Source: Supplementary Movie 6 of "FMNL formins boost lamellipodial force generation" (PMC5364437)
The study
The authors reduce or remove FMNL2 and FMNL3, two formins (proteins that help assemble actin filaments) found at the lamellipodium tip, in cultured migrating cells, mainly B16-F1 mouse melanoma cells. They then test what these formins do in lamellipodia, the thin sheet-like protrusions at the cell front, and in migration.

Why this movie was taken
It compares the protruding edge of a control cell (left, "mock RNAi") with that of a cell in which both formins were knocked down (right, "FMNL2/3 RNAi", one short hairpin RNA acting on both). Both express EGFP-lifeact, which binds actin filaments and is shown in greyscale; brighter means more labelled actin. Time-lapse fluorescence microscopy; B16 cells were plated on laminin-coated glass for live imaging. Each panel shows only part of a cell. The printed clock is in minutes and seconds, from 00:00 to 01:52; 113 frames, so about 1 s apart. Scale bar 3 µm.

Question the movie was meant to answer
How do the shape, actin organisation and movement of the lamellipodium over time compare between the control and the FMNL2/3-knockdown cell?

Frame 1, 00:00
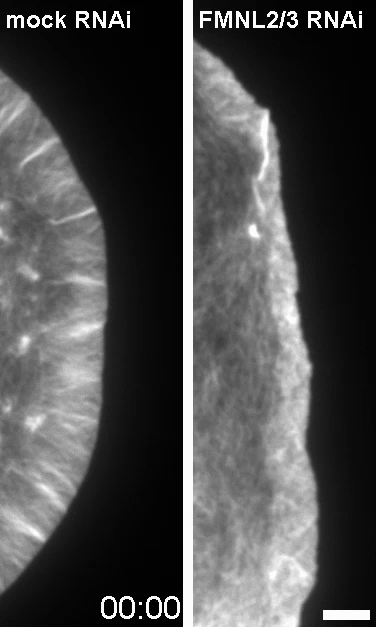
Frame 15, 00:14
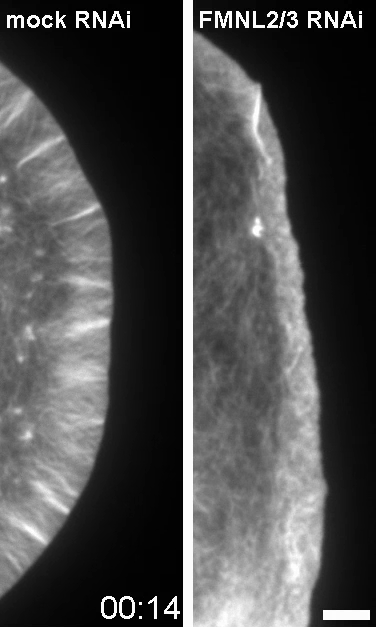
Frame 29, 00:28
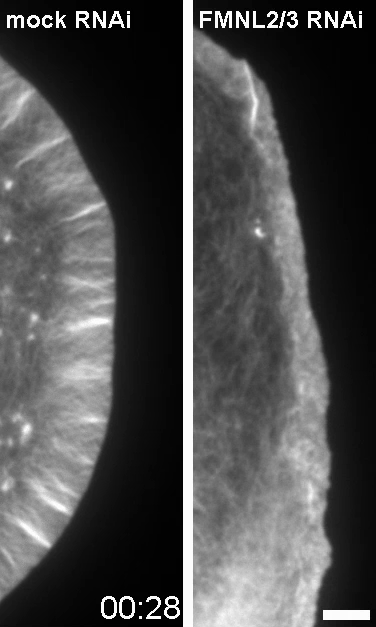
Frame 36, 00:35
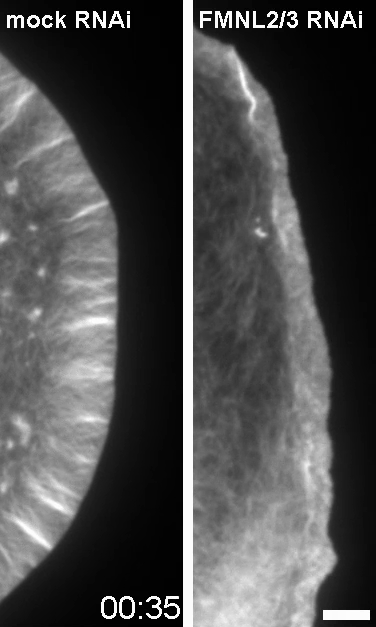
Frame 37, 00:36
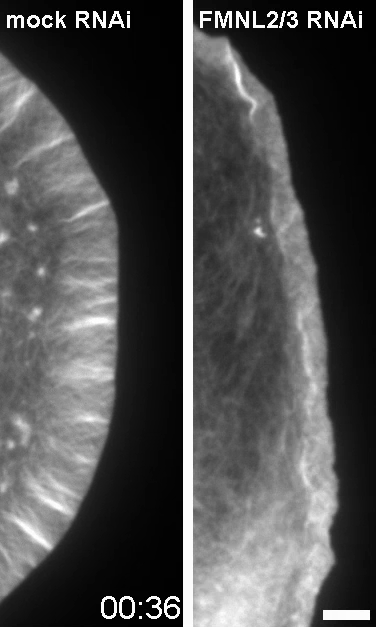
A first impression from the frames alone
A bundle lying almost along the membrane moves sideways much faster than the edge advances, as if treadmilling. Seen: the outer end of the large bundle stays at or near the membrane and slides up the front by about 2, 1.5 and 1 µm over successive intervals to 00:35. That is roughly 4.5 µm in 35 s, or 7-8 µm/min, against about 1-2 µm/min of forward edge gain. Its inner tail fades, and later its inner end buckles into a hook. The nearby bright cluster barely moves, so the whole cell is not drifting. Established: filaments with barbed ends at an oblique membrane can be carried sideways by their own elongation. Inference: the bundle may still be elongating quickly at its tip without normal FMNL2/3 while it has lost its perpendicular anchoring. If so, the missing function would be orientation or cross-linking into the network rather than elongation. Passive dragging by sideways network flow is the main alternative.

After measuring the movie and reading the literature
Slanted actin bundle grows along the cell edge
In one melanoma cell depleted of two formins, one slanted actin bundle slides along the cell edge, most likely because it grows at its tip while its older part stays put and fades; one bundle in a control cell of the same paper looks alike by eye.

First the limits. This is one bundle in one knockdown cell. No mark was bleached on it, no tip protein was imaged, and oblique bundles were not counted across cells, so the cause is inferred.

Cells push their front forward with a thin actin sheet, in which stiff actin bundles called microspikes are embedded. In this FMNL2/3-knockdown cell one large bundle leans strongly. The first reader saw its outer end run up the front faster than the front advances, and proposed treadmilling: growth at the tip while the older part stays behind.

The motion is real. The tip moves steadily at about 7 to 9 µm/min for 35 s, while the local edge gains 1.5 to 2.8 µm/min ahead of it and less than 1 µm/min on the other side. The lamella behind is still, so drift does not explain it. The bundle is about 50 degrees from the edge normal: oblique rather than lying along the membrane.

Does the tip grow, or is the bundle dragged? From frame 12 to 36, brightness marks inside the bundle stay put or slip slightly back, and a kink stays in place while the tip leaves it behind. The same kind of test recognises a simulated dragged bundle. The first 12 frames go against this: there, movement with the tip fits at least as well. Some neighbouring patches also seemed to move upward. Treadmilling is the likelier reading, at about 80%.

Ordinary growth may be enough. The paper's assembly rate in knockdown cells, 4.57 µm/min, predicts about 7.1 µm/min for a bundle tilted by 50 degrees. This is a loose check, because the angle is uncertain.

The wider idea, that FMNL2/3 anchor or orient bundles, is not supported. This movie's control microspikes are slow, but the mock cell of Movie 5 has a bent, oblique bundle whose tip slides at roughly 7 µm/min by eye, and the Movie 5 knockdown cell has no clear counterpart. Sideways-moving bundles are described in unmanipulated B16-F1 cells, and the link between tilt, flow and sideways speed is established.

One caution: the knockdown panel skips roughly 5 to 6 s between frames 36 and 37, so the snap of the hook is exaggerated, although bending starts earlier.

The source paper reports unchanged assembly and fewer microspikes; I found no mention of this bundle in what I read. It is one clear example of a known behaviour.

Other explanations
1. Passive dragging by sideways flow: about 12% as the main cause over frames 1-36. For: frames 1-12; two of four lamellipodium patches on the right matched upward motion of about 9 µm/min (r 0.81, 0.53) and the patch left of the tip 3 µm/min. Against: the other two patches did not move upward, later marks and kink stay put, and edge ripples travel both ways (weak, r 0.16-0.24). Dragging early and growth later is not excluded.
2. Stage drift or splice: about 1%. Lamella is still; the splice follows the measured interval.
3. Bleaching: can contribute to tail fading, since panel intensity falls steadily, but cannot move the tip.
4. A wave of bundling along pre-existing filaments, without elongation: about 7%; lifeact alone cannot exclude it.
5. A specific FMNL2/3 role in bundle orientation, as an addition to the best explanation: about 8%. For: 16 microspike track starts in this movie's mock cell (12 distinct end points, as some merged) never exceeded about 2.6 µm/min over 35 s, and Movie 5's knockdown cell is no help either way. Against: the mock bundle in Movie 5 (1 of 2 mock cells imaged by fluorescence) and published lateral filopodia in unmanipulated B16-F1 cells.

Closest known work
Nearest: PMC2910478 (opened): 'lateral filopodia' in unmanipulated B16-F1 cells on laminin or fibronectin move along the lamellipodium and disappear in the transition zone or become arcs. Same cell line and behaviour; it differs in having no FMNL loss and 30 s frames. What is left as new: one example in an FMNL2/3-knockdown cell at 1 s resolution, with interior marks that stay put.
PMC7296148 (opened): fibroblast bundles tilted on average 49 degrees to the membrane normal; lateral speed = retrograde flow x tan(angle), after Oldenbourg 2000; also describes buckling. Same mechanism and angle range, different cells.
PMC7239657 (opened at passages): states that lateral flow of microspikes is driven by actin assembly at the membrane and that microspikes and lamellipodia polymerise at indistinguishable rates; active FMNL2/3 does not rescue microspikes without Ena/VASP. In the passages read, no sliding in FMNL-depleted cells.
Oldenbourg 2000, Nemethova and Koestler 2008 were met only as citations.

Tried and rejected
The first ridge traces locked onto the panel border or lost the tip; their speeds were discarded. A check's tip fit had outliers in frames 7-12 and was replaced by a check. Patch matching on the bundle body can slip along the bundle and follow the bright tip gradient, so I give it little weight, but its early result goes against my reading and is reported. Knockdown edge ripples are larger than in the control (sd 0.58 against 0.21 px), but correlations are low and I do not build on them. A second bright streak (knockdown, frames 57-70) was inspected, not tracked. The automatic track of the Movie 5 mock bundle locked to another branch. Literature searches: checks.

